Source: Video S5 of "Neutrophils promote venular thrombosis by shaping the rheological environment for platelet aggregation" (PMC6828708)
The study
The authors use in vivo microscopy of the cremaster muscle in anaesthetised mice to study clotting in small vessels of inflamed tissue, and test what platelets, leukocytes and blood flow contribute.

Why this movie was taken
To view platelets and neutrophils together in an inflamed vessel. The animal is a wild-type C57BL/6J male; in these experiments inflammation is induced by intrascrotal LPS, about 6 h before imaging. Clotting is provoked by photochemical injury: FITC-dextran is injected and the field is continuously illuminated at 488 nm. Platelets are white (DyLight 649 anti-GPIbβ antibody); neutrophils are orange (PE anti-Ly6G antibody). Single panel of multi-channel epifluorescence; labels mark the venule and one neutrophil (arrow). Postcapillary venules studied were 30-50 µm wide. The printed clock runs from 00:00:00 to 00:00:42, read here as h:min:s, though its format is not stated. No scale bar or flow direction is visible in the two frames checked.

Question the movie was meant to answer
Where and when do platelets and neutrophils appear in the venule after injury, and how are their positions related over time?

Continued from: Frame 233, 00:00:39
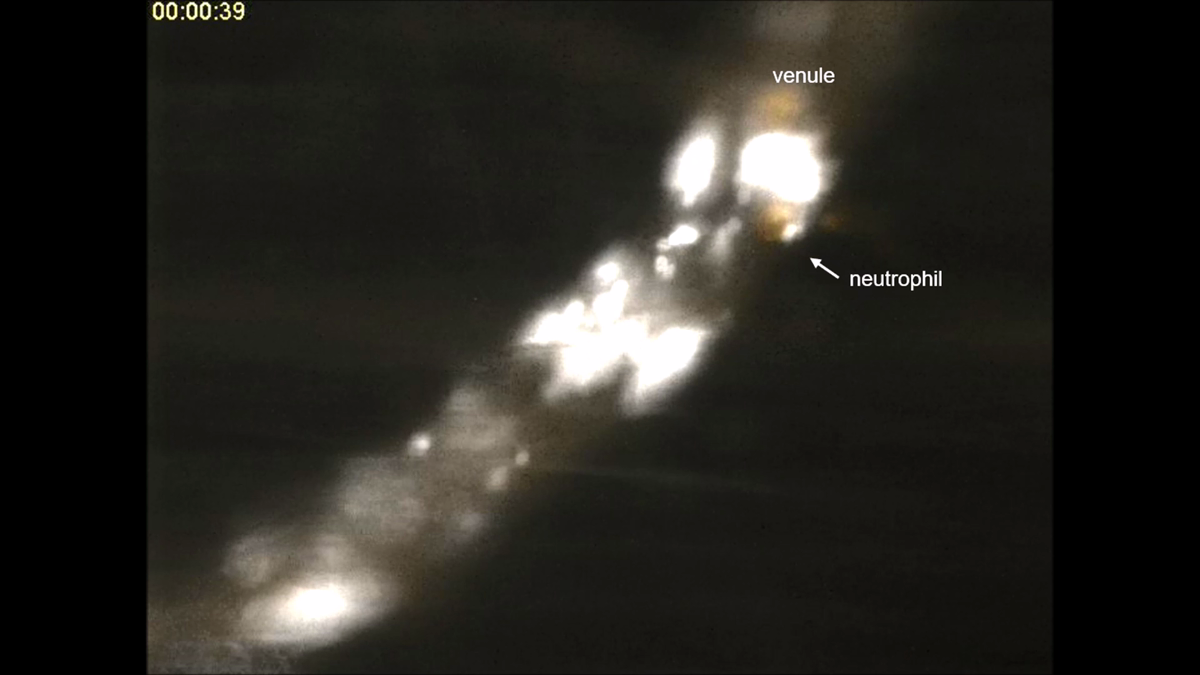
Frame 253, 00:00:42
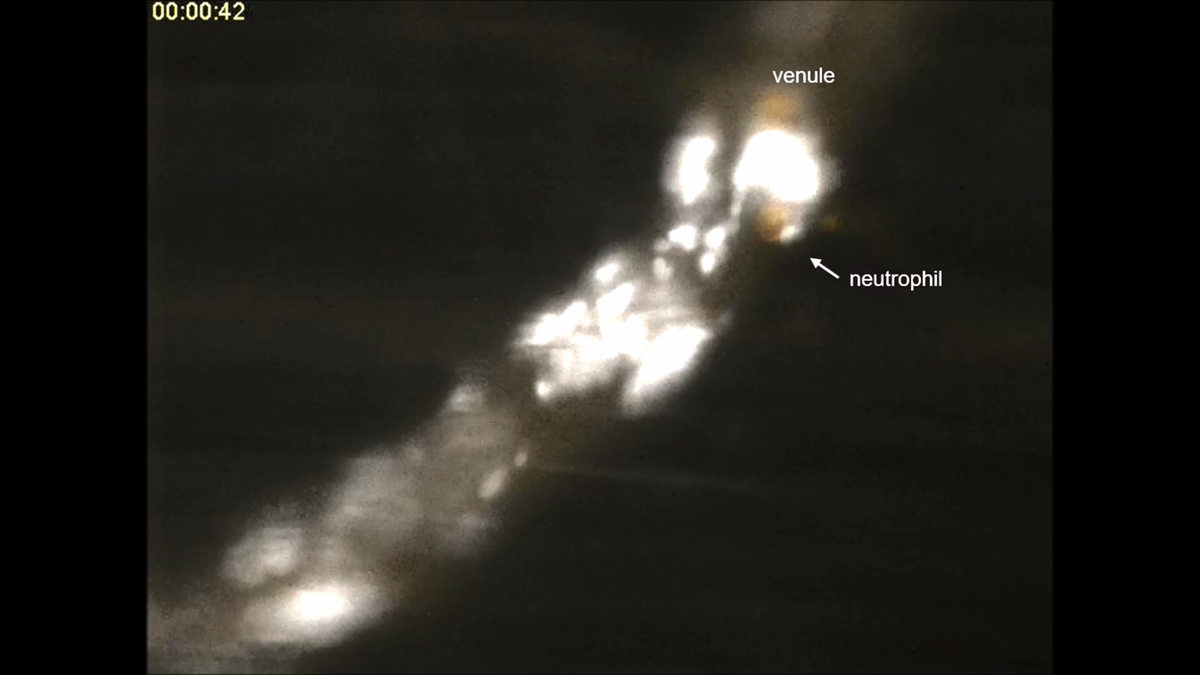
Platelets now clearly occupy more of the stretch beside the labelled neutrophil, where the channel was already narrow, while the upstream band stays joined. Between 40 and 41 s, the dim platelet cluster on that cell's luminal side gives way to a compact, bright one, with a thin strand reaching back to the large mass; by 42 s it has a second lobe and nearly meets the opposite-wall cluster. Focus sharpens at the same moment, and the cluster and its beaded link were already present, so much of the change is probably sharper imaging of existing platelets. The second lobe could still be a captured clump, or platelets held along a von Willebrand factor strand.

Upstream of the band, dim platelet patches now fill much of the lumen, at nearly twice the signal of the first ten seconds, which suggests stagnating or adhering platelets behind the clot. The bright wall spot that appeared at 39 s is lost by 41 s, so its adhesion was reversible and some flow may remain, while the pair on the opposite wall holds. A small platelet spot on the band's upstream edge at 42 s could be a new capture.

Both neutrophils still flank the same mass. Platelets thus accumulate around arrested neutrophils, but also form the band without evident neutrophil contact. Their positions cannot show whether neutrophils promote clotting, and full occlusion remains unproven.

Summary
In this inflamed, light-injured venule, the wall captures platelets and neutrophils while flow delivers more. At 0 s, patchy platelet deposits and an arrested neutrophil are already present. By 10 s, platelets flank that cell while other neutrophils pass at up to about one cell diameter per second, probably by selectin-mediated rolling. A second neutrophil slows from about 12 s and is nearly stationary by 23 s. Between the two, just downstream of the first, platelets build a dense mass, partly from clumps carried along the wall (15–18 s), and the channel beside it narrows to under one neutrophil diameter by 20–26 s.

Upstream, platelets brighten from about 17 s and form an almost continuous band across the venule by 23 s. Its gap to the opposite-wall cluster reopens at 28 s, then closes by about 36 s and stays closed. A third deposit, on the wall far upstream, grows from about 8 to 29 s over a faint Ly6G signal. Between it and the band, dim platelets spread through the lumen, reaching nearly twice their early signal by 42 s.

Growth probably combines von Willebrand factor–GPIb tethering, favoured where flow slows behind obstacles, with fibrinogen–αIIbβ3 bridging. Some clumps detach, so adhesion is partly reversible. Streaks suggest flow until about 35 s; occlusion is unproven.

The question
The movie answers this partly. Platelets and neutrophils are both present at 0 s, so it does not show which arrived first. Around the labelled neutrophil, arrest precedes the large platelet mass (0, 10, 23 s). The second neutrophil, however, slows where platelets already sit (10–18 s), so neither order is universal. From 23 to 42 s, both neutrophils stay beside the shared mass, and the far-upstream deposit also grew beside a Ly6G signal, while the band grew from sites with no visible neutrophil. After about 20 s its brightness could hide one. Their positions therefore overlap only in part. A companion movie of a neutrophil-depleted, inflamed venule also fills with platelets within about 5 min, so neutrophils are not strictly required. Projection, saturation, focus shifts and an uncertain injury onset leave direct binding, causality and timing from injury unresolved.

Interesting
1. Passing neutrophils may seed platelet deposits. One crosses the future band's site with platelets beside it (1–3 s), and platelets remain after it leaves. Neutrophil proteases or transferred vesicles could prime the wall, or the injured endothelium could act alone. Confidence is low: the depleted companion venule still clots, and an earlier light-injury study cited in PMC3401143 found LPS enhancement to be neutrophil-independent. Mapping neutrophil tracks against later deposits, with and without PSGL-1 blockade, would test this.

2. Platelet beads line up between the large mass and the luminal cluster beside the labelled cell from about 32 s, and look like a thin strand at 41–42 s. It could be von Willebrand factor carrying platelets, or DNA from a neutrophil trap. The strand is visible, but its composition is a guess. Labelling both, then applying ADAMTS13 or DNase, would separate these.

3. Platelet clumps attach and leave within seconds: one appears to travel from the far-upstream deposit to a wall spot and vanish (11–15 s), and another wall spot lasts only from 39 to 40 s, while larger masses persist. Stability may require activation or fibrin. Confidence is moderate, since focus can hide clumps and one exposure per second can break a track. Confocal tracking with P-selectin and fibrin labels, plus αIIbβ3 or thrombin inhibition, would test it.

